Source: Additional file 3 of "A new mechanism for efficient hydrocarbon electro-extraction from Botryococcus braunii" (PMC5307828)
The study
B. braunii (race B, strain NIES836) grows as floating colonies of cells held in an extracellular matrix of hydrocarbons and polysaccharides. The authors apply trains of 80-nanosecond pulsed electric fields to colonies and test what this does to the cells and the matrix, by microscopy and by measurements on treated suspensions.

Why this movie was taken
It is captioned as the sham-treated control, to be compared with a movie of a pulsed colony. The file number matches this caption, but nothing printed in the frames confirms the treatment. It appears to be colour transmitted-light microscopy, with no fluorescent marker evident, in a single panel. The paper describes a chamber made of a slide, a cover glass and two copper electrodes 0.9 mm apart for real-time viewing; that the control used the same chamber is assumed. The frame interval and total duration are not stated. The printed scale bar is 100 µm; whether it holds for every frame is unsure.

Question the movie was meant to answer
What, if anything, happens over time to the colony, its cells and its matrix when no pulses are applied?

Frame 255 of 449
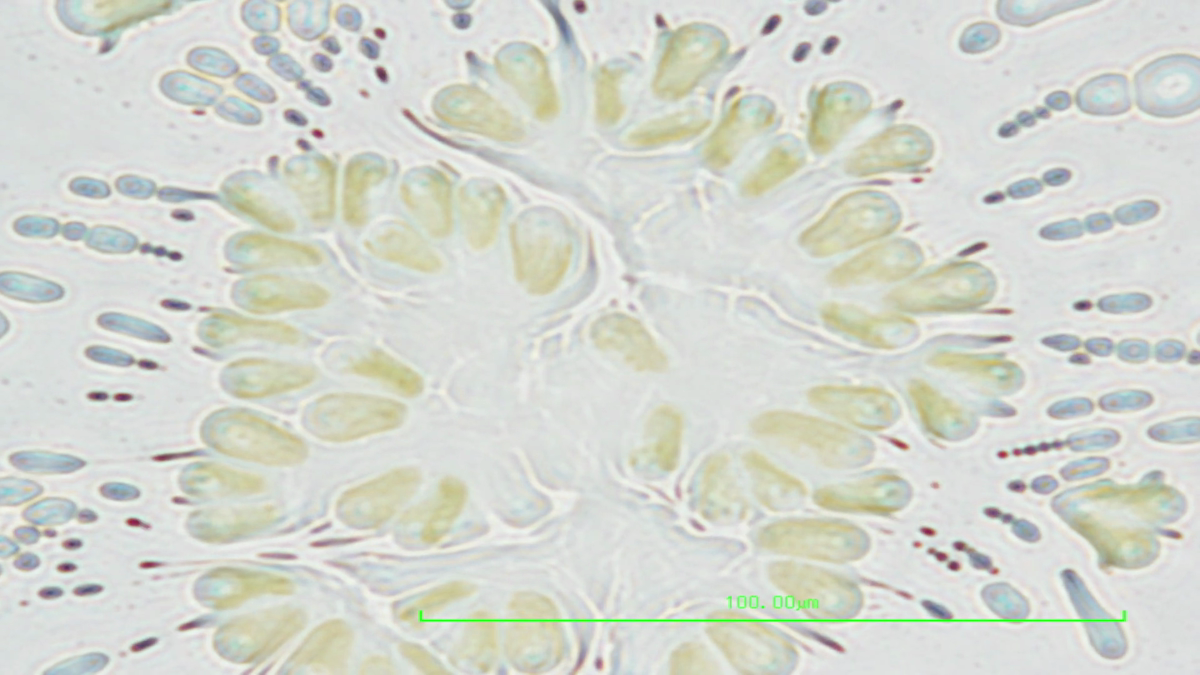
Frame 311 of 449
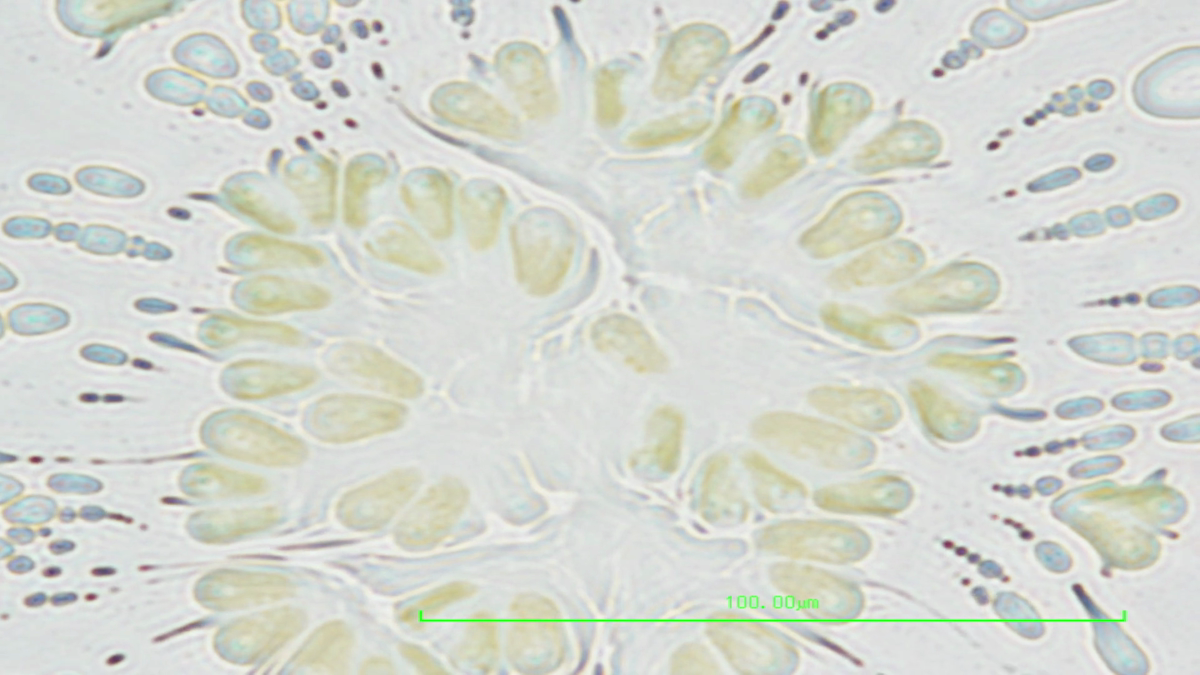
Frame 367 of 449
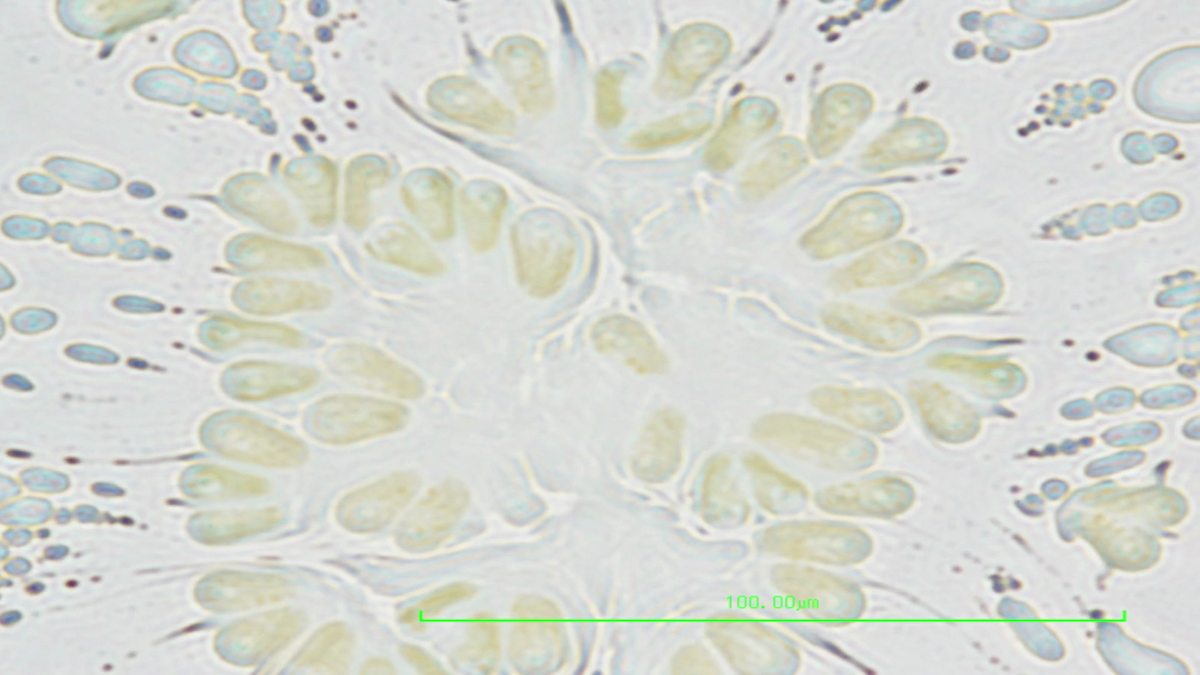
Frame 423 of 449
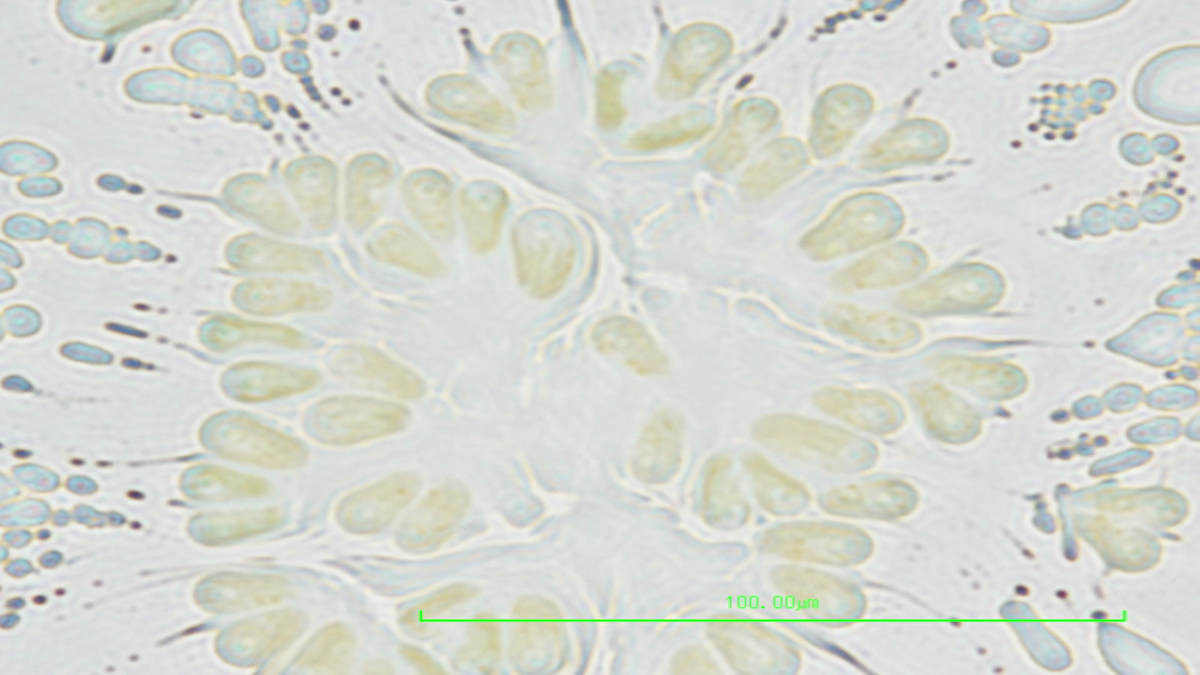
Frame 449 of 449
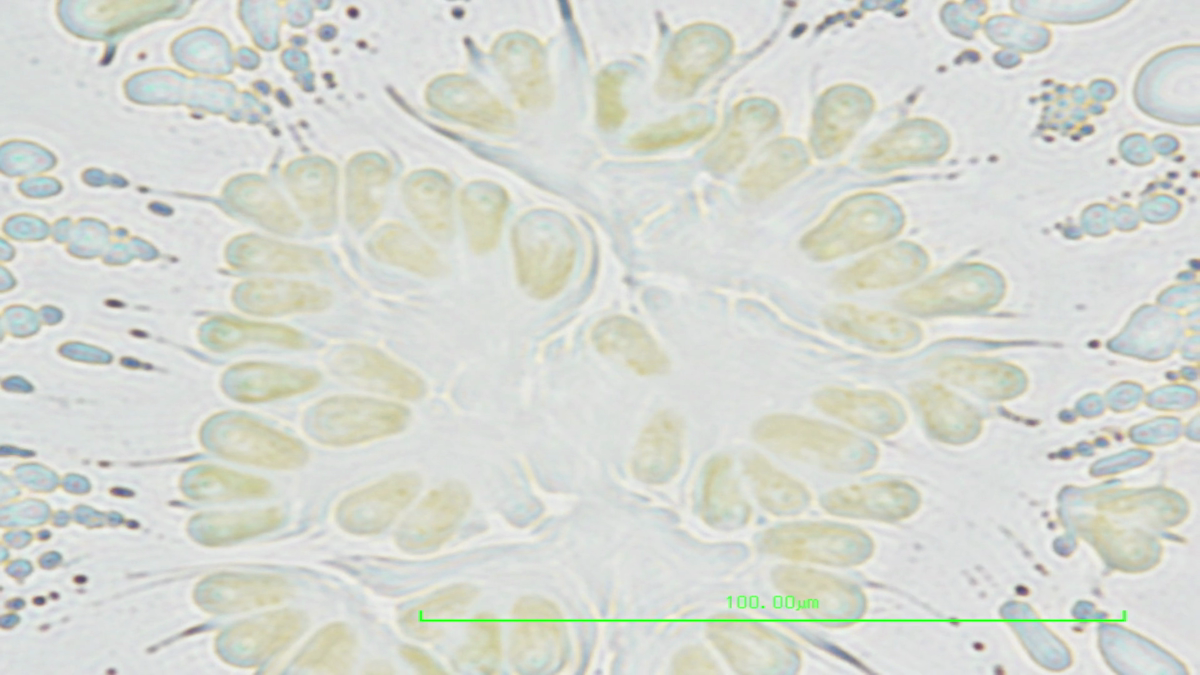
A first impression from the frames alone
Cells lose their chloroplast pattern one at a time, starting only after flattening has ended. Seen: angular, notched or banded pigment becomes an even, paler fill within the cell outline. The upper central cell changes near 229, the inner left-hand cells around 257-282, the lower central cell around 359-367, and upper left-hand rim cells later. The notes record absorption drops of about 10-20% within a few frames while neighbours stay level. Established: redistributing the same pigment evenly over a larger area should not lower mean absorption by flattening out concentrated patches, so pigment loss, thinning or lost scattering must add to it. Inference: spreading stopped near 184 and the changes continue for more than 200 frames, so this is not instant crushing. Each protoplast may fail after its own delay under sustained load, oxygen shortage, light or concentrating medium. It happens in the sham movie, so it could be mistaken for pulse damage.

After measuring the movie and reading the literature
Flattened algal cells lose chloroplast pattern one by one
In one unpulsed alga colony flattened under a cover glass, 34 of 43 measured cells lost their chloroplast pattern and about a third of their colour, each starting at its own moment over about 37 minutes while cells that had not yet changed stayed steady; why they did so is untested.

What cannot be tested comes first: there is one sham colony and no dye, load or light control, so death, its cause and the pigment chemistry are all inferred.

The movie shows an unpulsed Botryococcus colony squeezed under a cover glass until its cells lie in one layer, in their own oil. Most then change individually. A cell that has kept a dark, notched chloroplast for minutes begins to lose that pattern; pigment fills the outline more evenly and fades to pale yellow-brown.

By one rule, 34 of 43 cells switch, at frames 196 to 419, about 37 minutes at the supplement's 10 s per frame; other thresholds give 32 to 35. The opposite change occurs in none. During a switch the cell loses 14.5% of blue absorbance in 25 frames, against 0.15% change in cells not yet due, and cell-free patches are flat. Focus, light or drift cannot do this. The reader is right on the main point, but the loss takes minutes rather than a few frames and the lower central cell changes about 30 frames earlier than noted.

The background is not perfect. Pre-onset slopes range from about -4 to +5% per 100 frames, two cells fade gradually, and three that never switch gain red absorbance.

Fast spreading has essentially ended by frame 184, with about 1% creep afterwards. All 34 onsets come later, two within 15 frames. Contrast falls before absorbance. Absorbance summed beyond the outline falls in 32 of 32 cells with no matching gain around them. Pigment is therefore lost or optically altered, not just rearranged.

Waiting times are compatible with a constant risk of about 4% per minute, without detected dependence on position and with weak, non-significant clustering. Failure of each cell's internal compartments, followed by chlorophyll loss, is the best reading. The trigger is open: delayed injury, load, anoxia, light, medium, or the staining procedure that the supplement says was used.

In the pulsed movie 0 of 5 remaining pigmented regions switch in 35 minutes, though one loses 19% of blue slowly; they are too few and too different to decide anything.

The paper reports only that sham cells remain visible and nothing of this in what I read or viewed; the supplement's images could not be displayed. The nearest opened result is compartment collapse followed by chloroplast discoloration in Saintpaulia leaves. What is left as new is the cell-by-cell timing in one compressed Botryococcus colony, useful mainly as a caution: visible is not the same as intact. A membrane dye on unstained colonies, with and without spacers and light, would decide the cause.

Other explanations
Rivals 1, 2 and 6 compete with the event; 3-5 are possible triggers and can overlap.
1. Focus, lighting or drift: about 2%. Unswitched neighbours and cell-free patches stay steady; 0 of 43 rise events; no reversal above 2.5%.
2. Lamp photobleaching shared by all cells: about 3% as a gradual common process (median pre-onset slope 0.13% per 100 frames). Bleaching that starts after a cell fails remains possible.
3. Instant crushing during fast spreading: not supported as the moment of change, since 34 of 34 rule onsets fall after frame 184. Two (196, 198) follow within 15 frames. Delayed failure from injury received then is not excluded.
4. Sustained load, anoxia, light or concentrating medium: not separable. A slow creep of about 1% continues. No centre or hull-depth order, mildly against an agent entering from the edge.
5. Staining or fixation as predisposing cause: supported by the supplement's wording, untested.
6. Pure redistribution, chloroplast movement or sieve effect: about 4%. Integrated absorbance falls in 32 of 32 cells.
7. Cell-to-cell spread: about 10%; clustering p=0.06 at 75 px, 0.17 at 100 px, 0.30 at 150 px.

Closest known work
Nearest opened: PMC3581458 (passages), Saintpaulia leaf cells in which vacuole collapse and cytosolic acidification precede chloroplast colour change and fluorescence loss. Same: compartment failure then chloroplast discoloration. Different: cold shock, leaf tissue, mechanism measured there and not here.
PMC3855424 (passages): living B. braunii race B, Nile red, pressed under a cover slip with oil exuding. Same preparation; no time-lapse of chloroplast loss in the passages read.
PMC6682412 (passages): single diatom cells split into dying and surviving groups under H2O2. Same: unequal cell fate; different stress, organism and readout.
PMC5307828 (source, opened): same movie, oil expulsion only.
PMC5144741 (opened, no matching passage) and PMC8689514 (abstract only): stress in B. braunii; asynchronous yeast death.
Left as new: per-cell onset times and the accompanying pigment loss in one compressed Botryococcus colony. Ten title-and-abstract searches of open PMC found no report of it; that is a limited search.

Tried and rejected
First watershed masks merged cells and were replaced by seed-nearest masks, checked by eye; some rim outlines still include neighbouring edges. An earlier count of 35 included c50 and c20, which fade gradually, so the headline is now 34 by a single rule (c50 in, c20 out). A fixed-rule test with the opposite change as control, recovery, ring gain in 32 cells and depth from the hull were added. A printed time-reversed control in a check was coded so that it could only give zero and is not used. The hull is cut by the bottom of the field and by excluding the bottom rows, so depth is approximate. Fitted breakpoints and time constants use coarse grids. Absolute absorbance is approximate because camera gamma and compression are unknown. The waiting-time fit has 43 cells and low power.

